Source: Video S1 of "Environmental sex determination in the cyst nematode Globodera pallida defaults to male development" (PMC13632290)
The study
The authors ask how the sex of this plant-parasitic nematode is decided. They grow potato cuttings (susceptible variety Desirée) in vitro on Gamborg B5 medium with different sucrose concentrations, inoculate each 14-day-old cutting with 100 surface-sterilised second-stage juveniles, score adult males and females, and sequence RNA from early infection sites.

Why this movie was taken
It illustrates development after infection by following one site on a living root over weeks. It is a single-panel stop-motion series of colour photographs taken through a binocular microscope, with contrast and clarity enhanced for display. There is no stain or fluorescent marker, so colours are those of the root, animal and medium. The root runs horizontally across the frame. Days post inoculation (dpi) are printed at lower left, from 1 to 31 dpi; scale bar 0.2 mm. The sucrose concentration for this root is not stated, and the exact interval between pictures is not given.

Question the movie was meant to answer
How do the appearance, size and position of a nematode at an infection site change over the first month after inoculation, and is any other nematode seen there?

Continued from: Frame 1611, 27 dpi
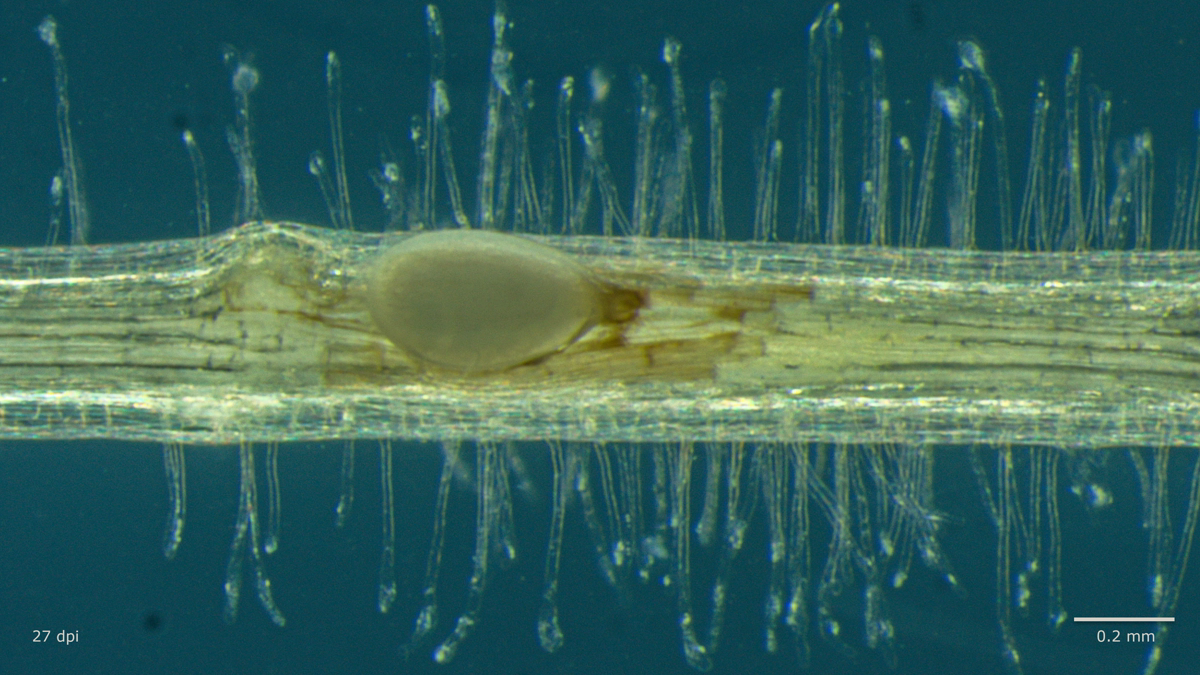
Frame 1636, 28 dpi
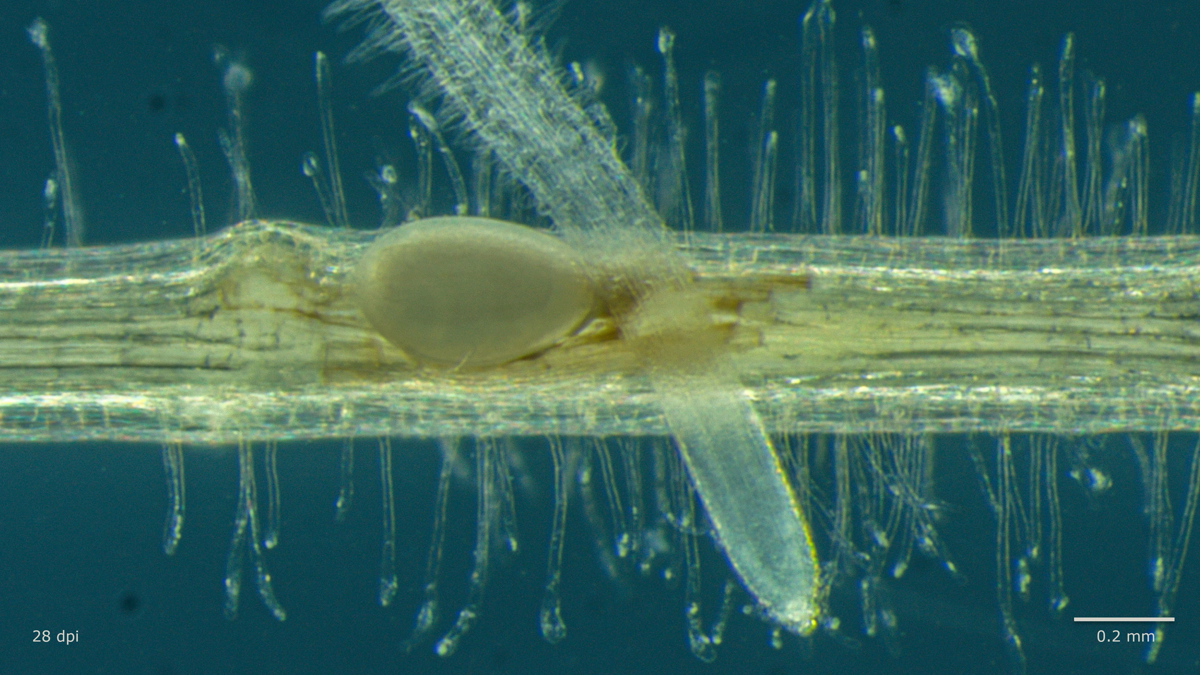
The host has sent another root tip through this site, so at least part of the root system is still growing despite feeding the nematode. The new root crosses in front of the infected root and ends in a tapered tip. Its smooth young zone lies behind that tip, and root hairs appear only on the older part, the usual gradient from dividing to elongating to maturing cells. About 1.5 mm of it is visible, all added to view since 27 dpi, so it advanced at roughly that rate or faster if the labels are one day apart. It passes continuously over the browned files, so it is probably a neighbouring root rather than a lateral from this site or from the bulge.

The female-like nematode grew only slightly, to about 0.30 by 0.48 mm, close to measurement error, though its flank now stands a little further beyond the root's edge. Its neck region is partly covered, and no second nematode is recognisable.

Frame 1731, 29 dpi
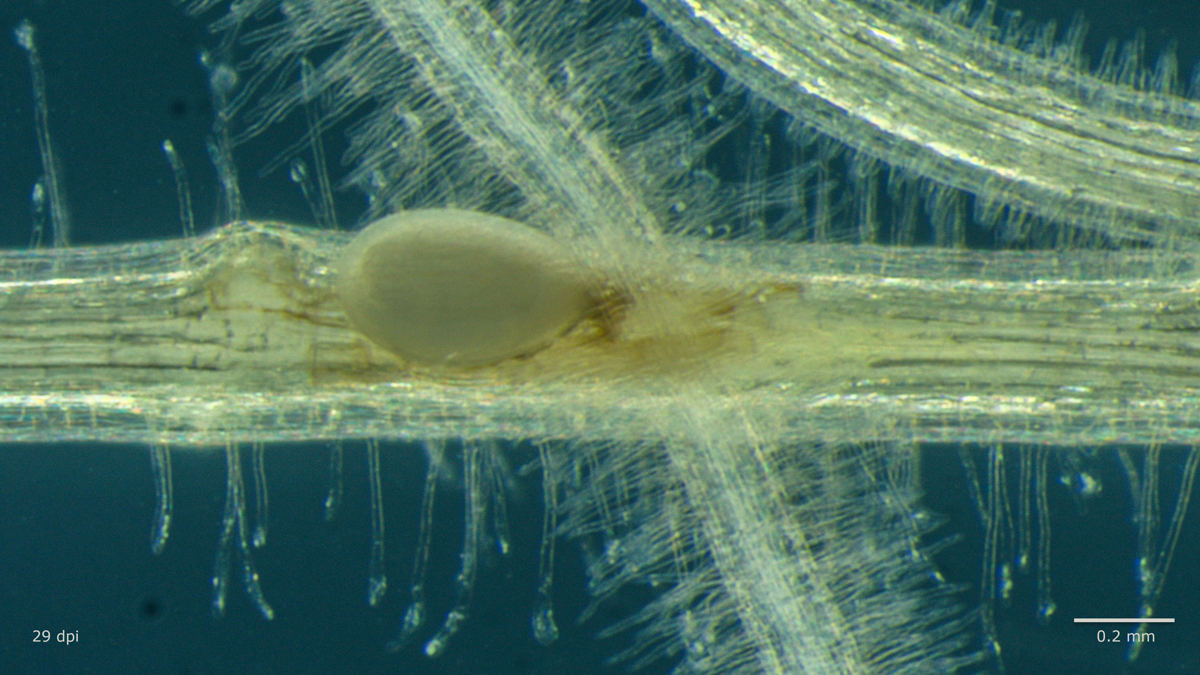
The root system keeps growing while the parasite feeds. Where the crossing root was smooth at 28 dpi it now bears a dense fringe of hairs, many about 0.2–0.3 mm long, and its tip has advanced out of view. Its surface cells have therefore passed from elongation to hair formation within about a day. Root hairs in general extend by secreting new wall at their tips, and they widen the surface for water and ion uptake. A second, thicker root also curves past the site. With no tip visible, I cannot tell whether it grew in or was pushed in by other roots.

The female-like nematode enlarges slightly again, to about 0.32 by 0.50 mm, and her rear edges closer to the bulge relative to fixed root landmarks. These small steps since 27 dpi suggest slow, continuing growth, probably still fed by the hidden syncytium. No second nematode is recognisable, though the new hairs could hide a slender male.

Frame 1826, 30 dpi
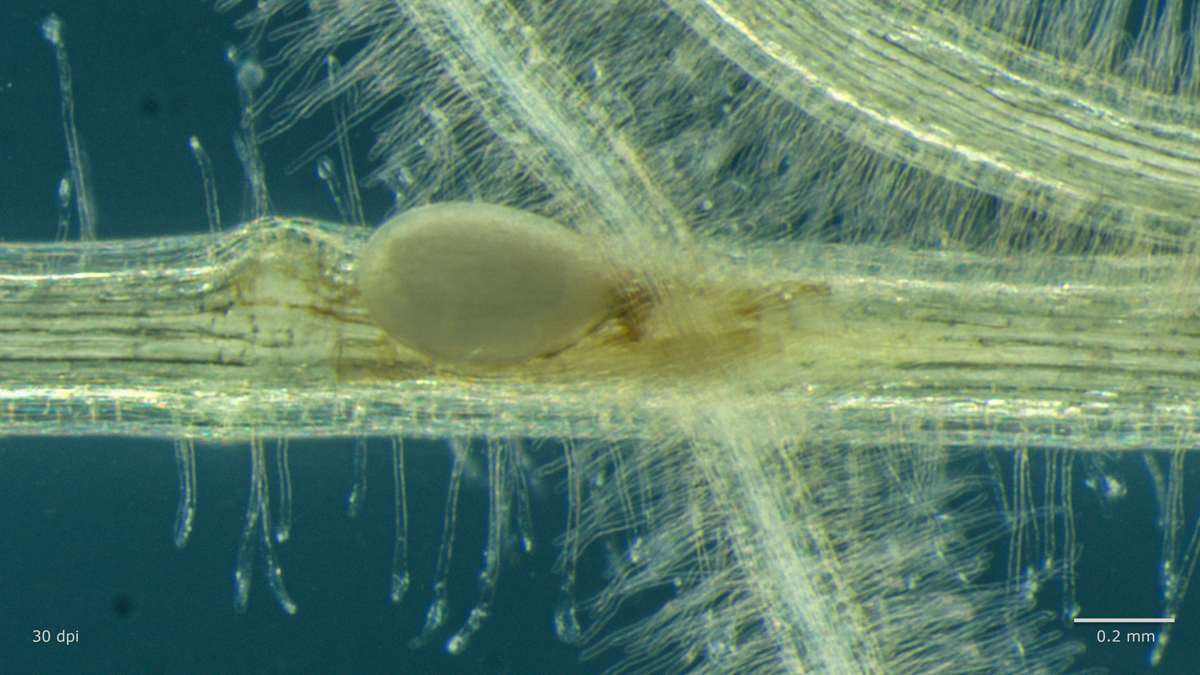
The second, thicker root is still maturing. At 29 dpi its hairs were mostly short, but by 30 dpi they have lengthened into a dense fringe on both flanks that fills much of the gap beside the infected root. Such rapid hair growth marks young tissue, so this root probably grew in recently, which my last note left open. Hairs on the crossing root have nearly finished growing, and the infected root's old, sparse hairs have not lengthened. The plant therefore still has resources for new absorptive surface, although this says nothing directly about supply to this syncytium.

The female-like nematode measures about 0.33 by 0.52 mm. That gain is close to measurement error, but her rear has again edged toward the bulge relative to the root, continuing the slow trend since 27 dpi. Her neck stays anchored at the same brown spot, suggesting continued feeding. No second nematode is recognisable, though the thickening hair mat could now hide a slender male more easily.

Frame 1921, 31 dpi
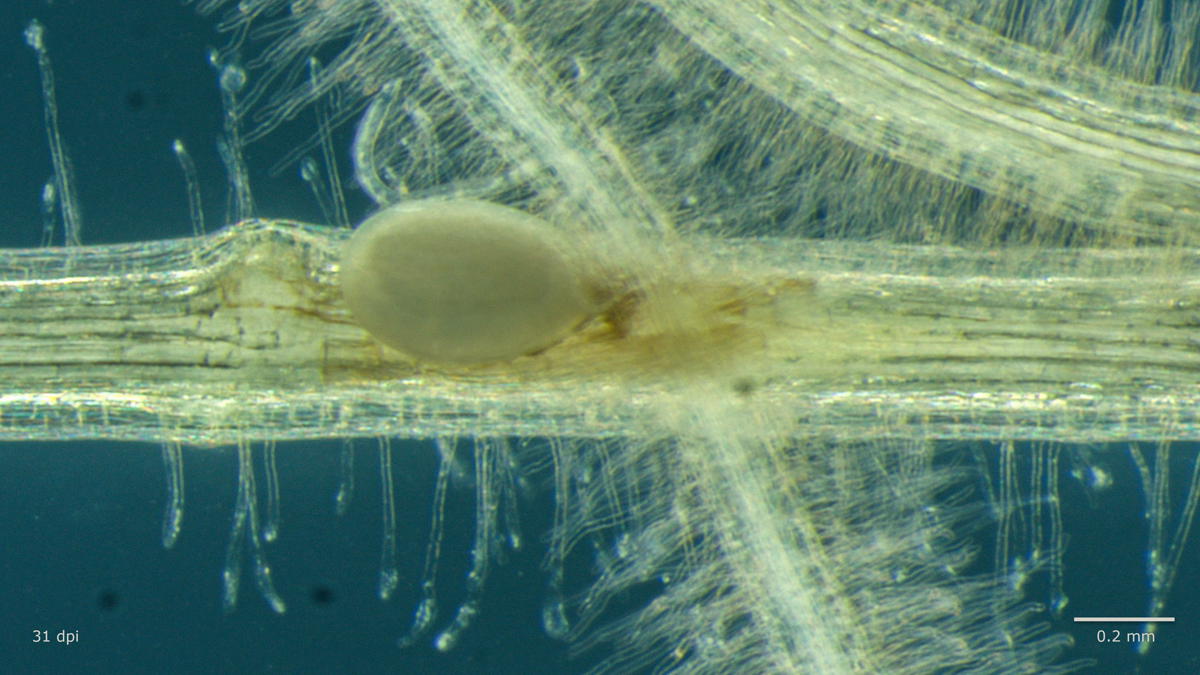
Another nematode has reached the swollen female, and it is probably an adult male. A slender, smooth, curved worm that was absent at 30 dpi now arcs through the root hairs, bends at her exposed flank and continues along her body until it is lost at the crossing root. It is about 0.03 mm wide; nearly 0.3 mm stands clear of the female, and the traceable path is about 0.6 mm. Second-stage juveniles of this species, like those seen here at 1–2 dpi, are under about 0.5 mm long and only 0.02 mm wide (PMC7920306), so this is very unlikely to be a new invader. A root hair would hardly appear fully formed in this shape within a day.

In cyst nematodes, males leave the root and follow pheromones released by females (PMC8035638). This one probably did the same, coming from a feeding site out of view, since no other swollen juvenile developed here. Its arrival strengthens the case that the resident is a mature female. Contact is likely, but copulation cannot be seen.

The female has not measurably grown since 30 dpi, and her neck remains anchored among the brown cells.

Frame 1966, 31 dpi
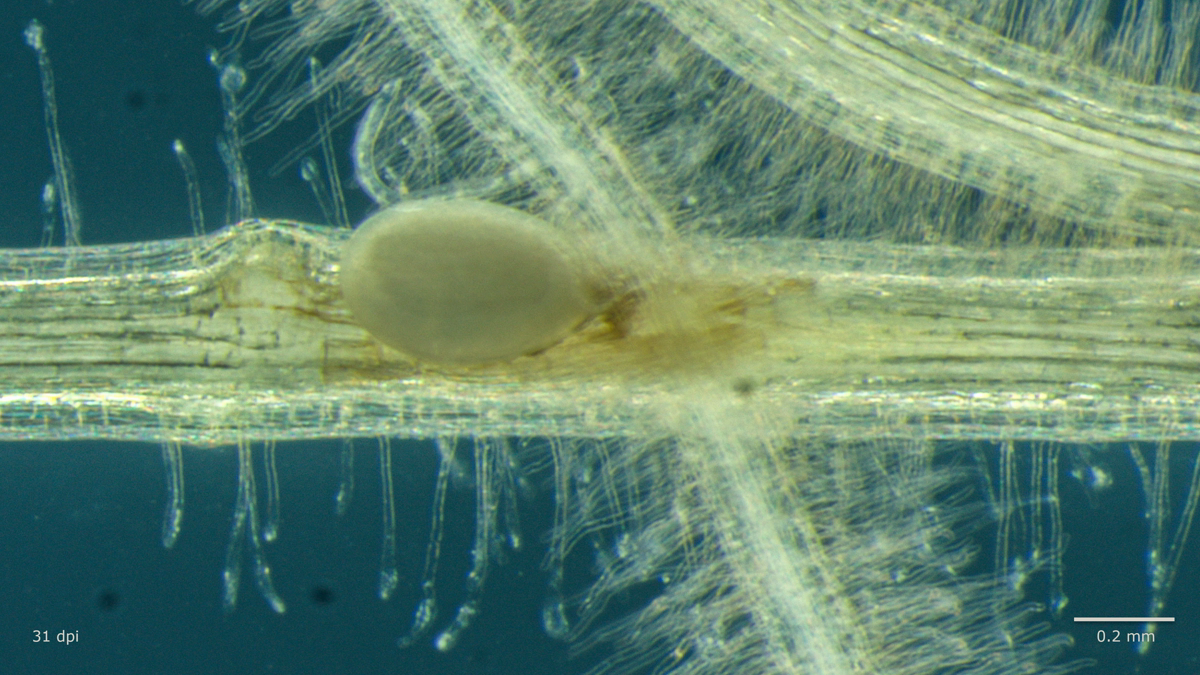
The nematodes and root show no change here: both views carry the 31 dpi label and match down to individual root hairs, so this is almost certainly one photograph held on screen. The slender worm's stillness therefore does not show that it has settled, attached or begun mating, and the female's unchanged outline does not show that she has stopped growing.

The held view does show where the two animals meet. The presumed male curves toward the female's exposed flank, while her narrow neck end remains among the brown cells on the other side of her body, so she could in principle be mated without leaving her feeding site. In cyst nematodes, a fertilised female goes on to fill with eggs, and her body wall later hardens and tans into a cyst. She is still pale and smooth, with no visible eggs or tanning, so the series ends before fertilisation could be judged.

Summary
A *Globodera pallida* juvenile invades a root and lives on host cells it fuses into a syncytium; this feeding site stayed hidden throughout. At 1 dpi slender worms, almost certainly mobile second-stage juveniles, lay on the root; one more was seen at 2 dpi and none at 3 dpi. The host had already reacted: cortical files were brown at 1 dpi, and browning spread to about 1 mm by 2–3 dpi, probably through phenolic oxidation in injured cells, then stopped at cell walls. No nematode was resolvable inside the root until about 9 dpi, when a pale lens about 0.05 mm wide began to displace its neighbours. It widened to 0.06 mm at 10 dpi, 0.085 mm at 14 dpi and 0.13–0.14 mm at 16 dpi, when it was clearly a spindle-shaped nematode, so a syncytium was probably feeding it. It paused near 0.15 mm wide from 17 to 21 dpi, then widened to 0.21 mm at 24 dpi and 0.28 mm at 27 dpi, when it had probably split the cortex. This sustained swelling identifies it as very probably female. Her neck stayed fixed while her rear expanded, reaching about 0.33 by 0.5 mm by 30–31 dpi. New roots were present by 28–29 dpi and grew hairs, so the host was still growing. At 31 dpi a slender worm, probably a male, lay beside her.

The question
The movie answers this clearly for appearance, size and position from about 9 dpi, but not for entry into the root. The resident nematode changes from unresolvable (1–8 dpi) to a narrow lens (9–14 dpi), a spindle (16 dpi), a flask (17–24 dpi) and a pale, swollen body protruding from the root (27–31 dpi). Width grows more than sixfold from 9 to 31 dpi. Its neck stays at one brown spot, with no sign of migration once it is visible. Other nematodes appear twice: probable juveniles on the root surface at 1–2 dpi, and a worm-shaped animal beside her exposed flank at 31 dpi. The late worm's girth and traceable length of about 0.6 mm suggest a male rather than a juvenile; mating is not shown. Whether a surface juvenile became the resident cannot be told. One root at unstated sucrose cannot show what determines sex.

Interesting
First, growth came in steps: a faster gain after 14 dpi, a pause from 17 to 21 dpi, then rapid swelling. The pause could be a moult or a temporary feeding limit. I am fairly sure of the pause, unsure of its cause; frequent imaging for shed cuticles, alongside sections measuring syncytia, would separate them.

Second, the nematode developed among cells browned within three days, so early host damage did not prevent success. The browning may mark a juvenile's entry path, and its containment may spare the feeding site. The spatial match is clear, the link only probable, because several juveniles visited this root. Viability and phenolic staining, with labelled juveniles and mock-wounded roots, could test it.

Third, the presumed male appeared about four days after the female was first seen exposed. She may become attractive only once mature, or males may have been scarce or distant. Confidence is low with one encounter; offering males to females of known age, or their exudates, would test it.

